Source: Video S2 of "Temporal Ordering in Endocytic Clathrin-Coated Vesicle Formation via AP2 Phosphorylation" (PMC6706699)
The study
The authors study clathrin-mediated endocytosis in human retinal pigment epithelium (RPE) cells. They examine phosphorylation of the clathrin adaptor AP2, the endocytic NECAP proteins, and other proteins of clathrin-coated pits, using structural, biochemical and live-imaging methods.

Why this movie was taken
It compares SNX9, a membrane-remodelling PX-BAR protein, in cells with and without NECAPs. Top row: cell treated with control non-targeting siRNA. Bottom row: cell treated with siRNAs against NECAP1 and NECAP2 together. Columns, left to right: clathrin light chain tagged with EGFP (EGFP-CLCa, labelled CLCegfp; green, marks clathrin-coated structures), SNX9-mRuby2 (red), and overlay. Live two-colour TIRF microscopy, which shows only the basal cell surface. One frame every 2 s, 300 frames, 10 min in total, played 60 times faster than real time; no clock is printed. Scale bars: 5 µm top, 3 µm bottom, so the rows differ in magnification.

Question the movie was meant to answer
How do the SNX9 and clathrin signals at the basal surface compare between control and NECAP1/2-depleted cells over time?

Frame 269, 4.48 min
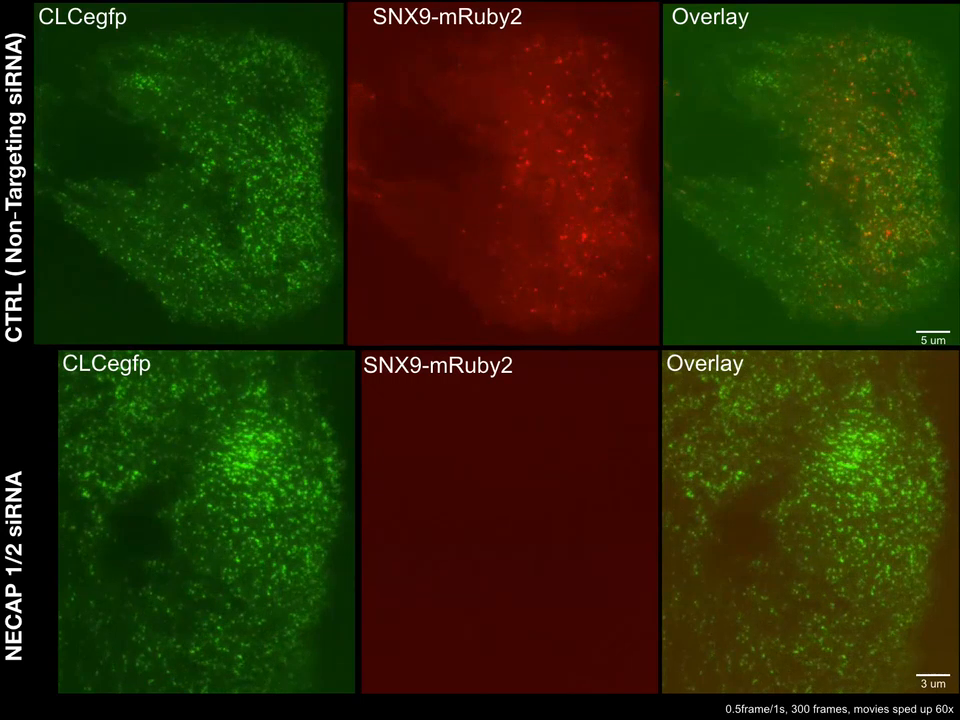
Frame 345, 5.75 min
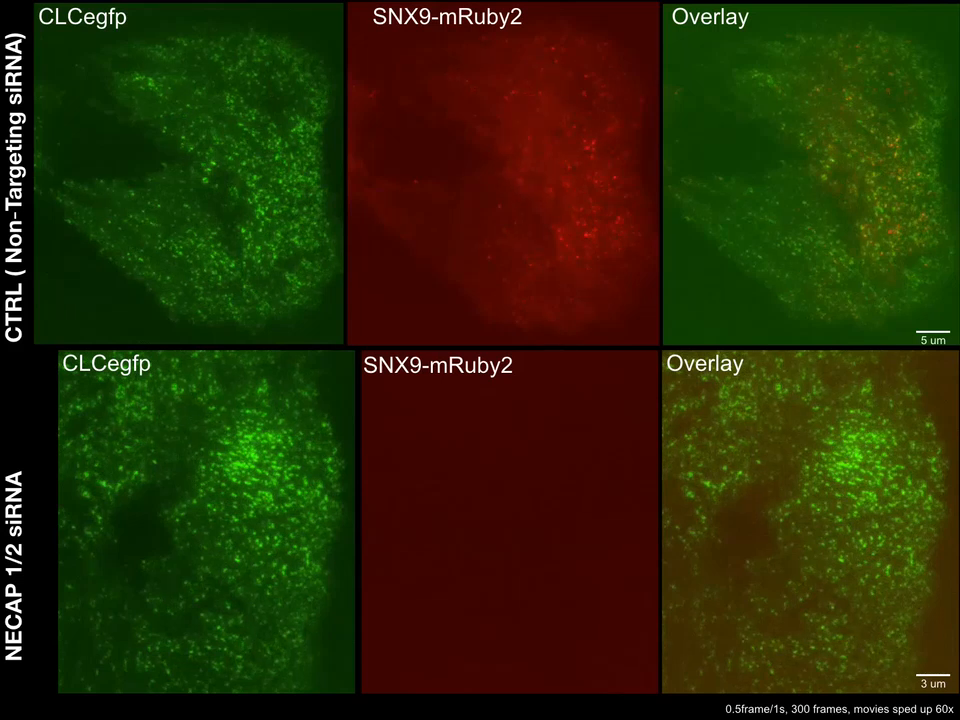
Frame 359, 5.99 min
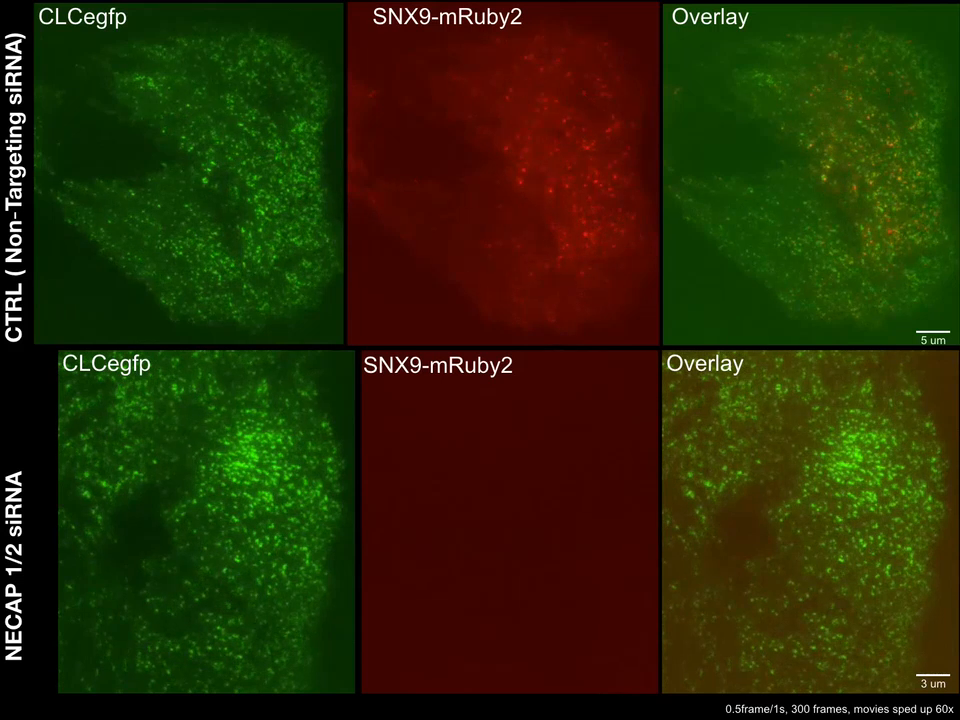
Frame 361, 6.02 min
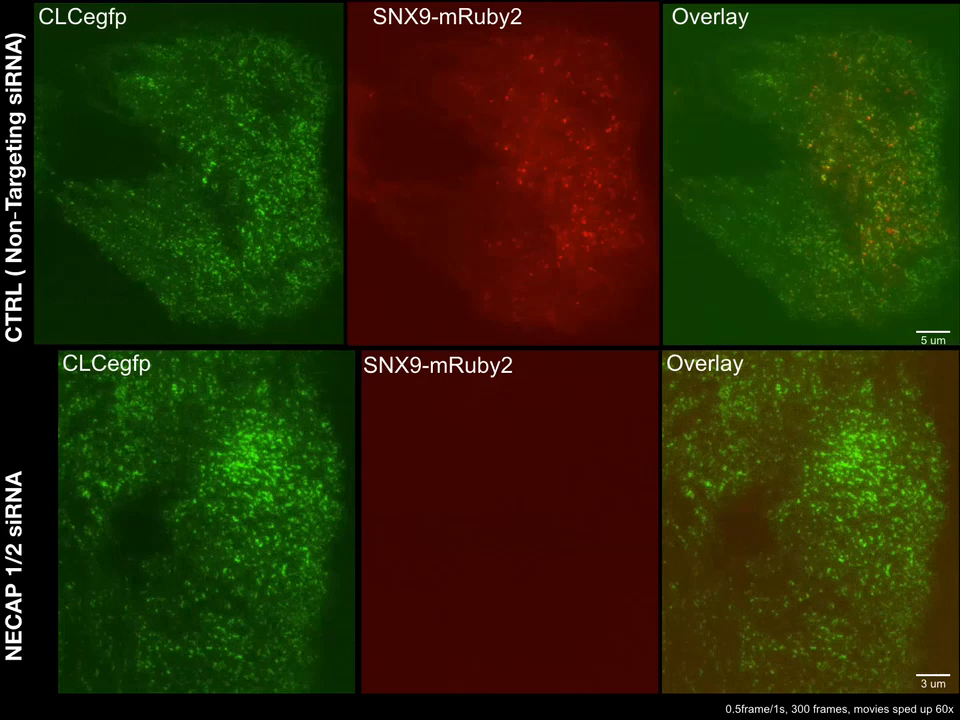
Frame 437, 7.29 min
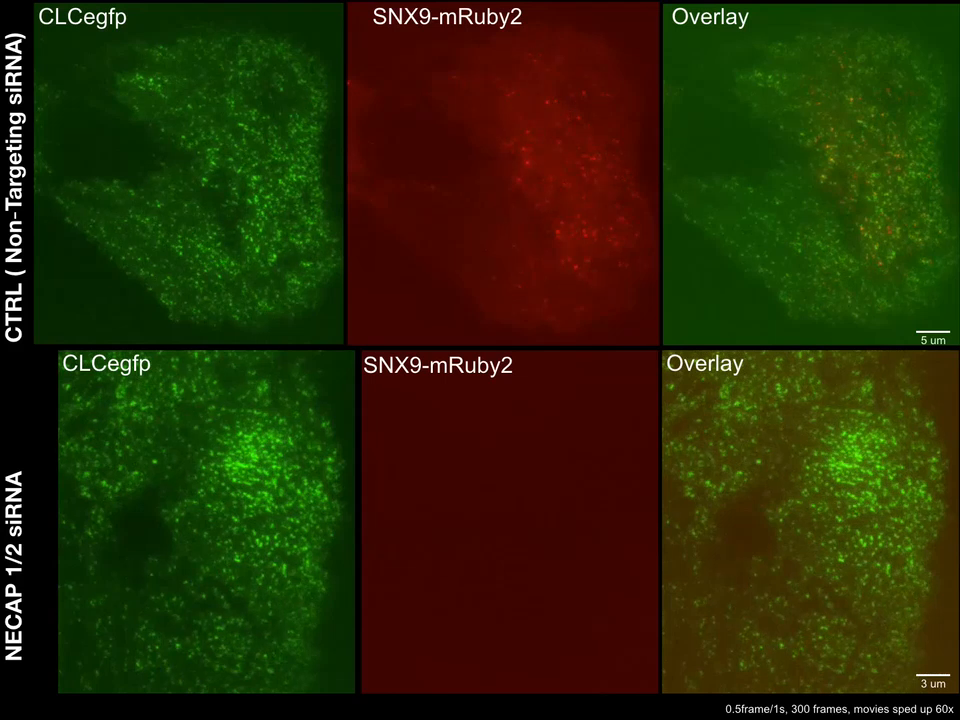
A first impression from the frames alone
SNX9 returns repeatedly to one fixed inner-edge coat that is not consumed. Frames: a bright SNX9 punctum stands at nearly the same place relative to the cell at about 3.4, 5.1, 6.5, 8.85, 9.1, 9.8 and 10.0 min, with dimmer periods between. The notes record SNX9 gain and loss near 5 and 6.4 min while clathrin dims by about a third but stays. Established: SNX9 usually peaks once, around scission. Inference: this may be a clathrin platform that buds repeatedly, or one where SNX9 binds and releases without scission. The notes treat only two visits, so the longer series of visits is new. Continuous low-level SNX9 between samples, or different neighbouring pits, could look similar.

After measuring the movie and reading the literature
Returning SNX9 visits are the movie played backwards
The protein SNX9 seems to keep coming back to one clathrin patch mainly because, from about 7.5 minutes on the reader's clock, the video file runs the same frames in reverse, so four of the seven listed visits are repeats of earlier pictures.

The first reader saw SNX9 return to one clathrin structure on the inner edge of the SNX9-rich part of the control cell, and proposed a platform that buds repeatedly. The test this needs, a scission or dynamin signal, cannot be run on this movie. The series itself also fails: of seven listed visits, four are replays, one is a different coat and two are real.

When I fitted the SNX9 position through time, the late visits repeated the early ones in reverse order. Comparing every frame with every other showed why. In the clathrin panels of both cells and in the control SNX9 panel, the movie runs forward to about 7.5 min on the reader's clock, then backward to the end, back to about 5 min. In each of these panels, 49 of 49 late frames have their best early partner within 4 frames of the mirror position. The bleached red background brightens again after the turn, and the site trace mirrors itself (r=0.89-0.93). Two separate cells cannot reverse at the same frame, so this belongs to the file; the step that caused it is unknown. The visits at 8.85, 9.1, 9.8 and 10.0 min replay about 6.2, 6.0, 5.3 and 5.1 min. The 3.4 min punctum lies 1.6-1.9 um away.

Two forward episodes remain, in one cluster of one cell. SNX9 at about 5.1 min is centred 4.9 px (0.72 um) from SNX9 at 6.0 min and 2.2 px (0.32 um) from its position at 6.4 min. Mirror pairs supply a built-in error estimate: median 0.24, maximum 0.94 px. Clathrin has three maxima there beforehand. Neighbouring pits are the likeliest reading (0.6, inferred). Against it, SNX9 slides between positions, the clathrin maxima merge, and the smaller shift is near the resolution limit, so one coat remains possible (0.15). The gap between episodes is shallow in the overlay, so SNX9 may be more continuous than it looks (0.2). Such sites are common: in forward frames 14 of 43 persistent clathrin sites show two or more SNX9 episodes.

Coats that persist after budding, with SNX9 around scission, are known (PMC3062526), as are consecutive pits at hot spots (PMC2731173). Figures 7B and S7C show only cohort averages with one late SNX9 peak, and I found no mention of the reversal in the text. The other movie is also padded, by restarting near frame 225.

Practical warning: nothing after about frame 453 in this file is independent evidence. I found nothing to suggest that the paper's measurements are affected.

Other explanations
1) One fixed platform that buds repeatedly (the reader's interpretation). For: clathrin persists and falls by about a third around the 6.4 min SNX9 peak; 2.2 px is not far above the resolution limit. Against: 2 of 7 visits survive, and they are displaced by more than the localisation error. For the seven-visit series: below 0.01. For two events on one coat: about 0.15. Scission is untested.
2) Neighbouring pits in a small cluster, each with its own SNX9. For: shifts of 2.2 and 4.9 px against a mirror-pair error of 0.24 (maximum 0.94) px; three clathrin maxima beforehand. Against: SNX9 at 6.0-6.4 min slides between the two positions, which a single moving or growing coat could also do; by 5.4 min the clathrin maxima have merged into one. About 0.6 for the two real episodes.
3) More continuous SNX9, with encoder effects exaggerating the gap. For: 15-frame keyframe pulse; the overlay gap is shallow, although overlay red may include rendering spill from green, which I did not separate. Against: both renderings agree on the bright positions. About 0.2.
4) Focus or global change: domain-mean clathrin is flat at 74-78. Below 0.03.
How ordinary is it: in forward frames (3-7.5 min), 14 of 43 persistent clathrin sites in the SNX9-rich region show two or more SNX9 episodes, 14 show one and 15 none; points 7 px away show two or more in 7%. The target shows 2. With the mirrored tail, 23 of 43 would count. The survey accepts SNX9 within 2 px, so it cannot separate one coat from close neighbours.

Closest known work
Nearest: PMC3062526 (Taylor 2011; passages opened). Scission at clathrin structures can be non-terminal (the structure persists), and SNX9 begins before scission and peaks about 12 s after it. Same: SNX9 at a clathrin structure that stays. Differs: NIH-3T3 cells, and a direct scission assay that is absent here.
PMC2731173 (Saffarian 2009; passages opened): pits forming consecutively at one hot spot, with an auxilin burst at each uncoating, distinguished from plaques. Differs: auxilin rather than SNX9, other cells.
PMC6706699 (source; passages and figures opened): one late SNX9 peak in cohort averages.
PMC5481832 (SNX9 recruitment via PI(3,4)P2): search abstract only, not opened.
Left as new: nothing biological.

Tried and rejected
Drift (0.4 px or less), global change and encoder pulsing do not explain the series; encoder pulsing may shape fine timing. My first survey of multi-visit sites was contaminated by the mirrored tail and was replaced by a forward-only survey. Controls for the mirror test: an inserted reversed tail scores 1.0, mmc5 0.03 or less, the forward part alone 0.115. True elapsed time is uncertain: the roughly 226 unique frames at the decoded spacing may stand for 7.5 min, or for all 300 stated frames resampled.

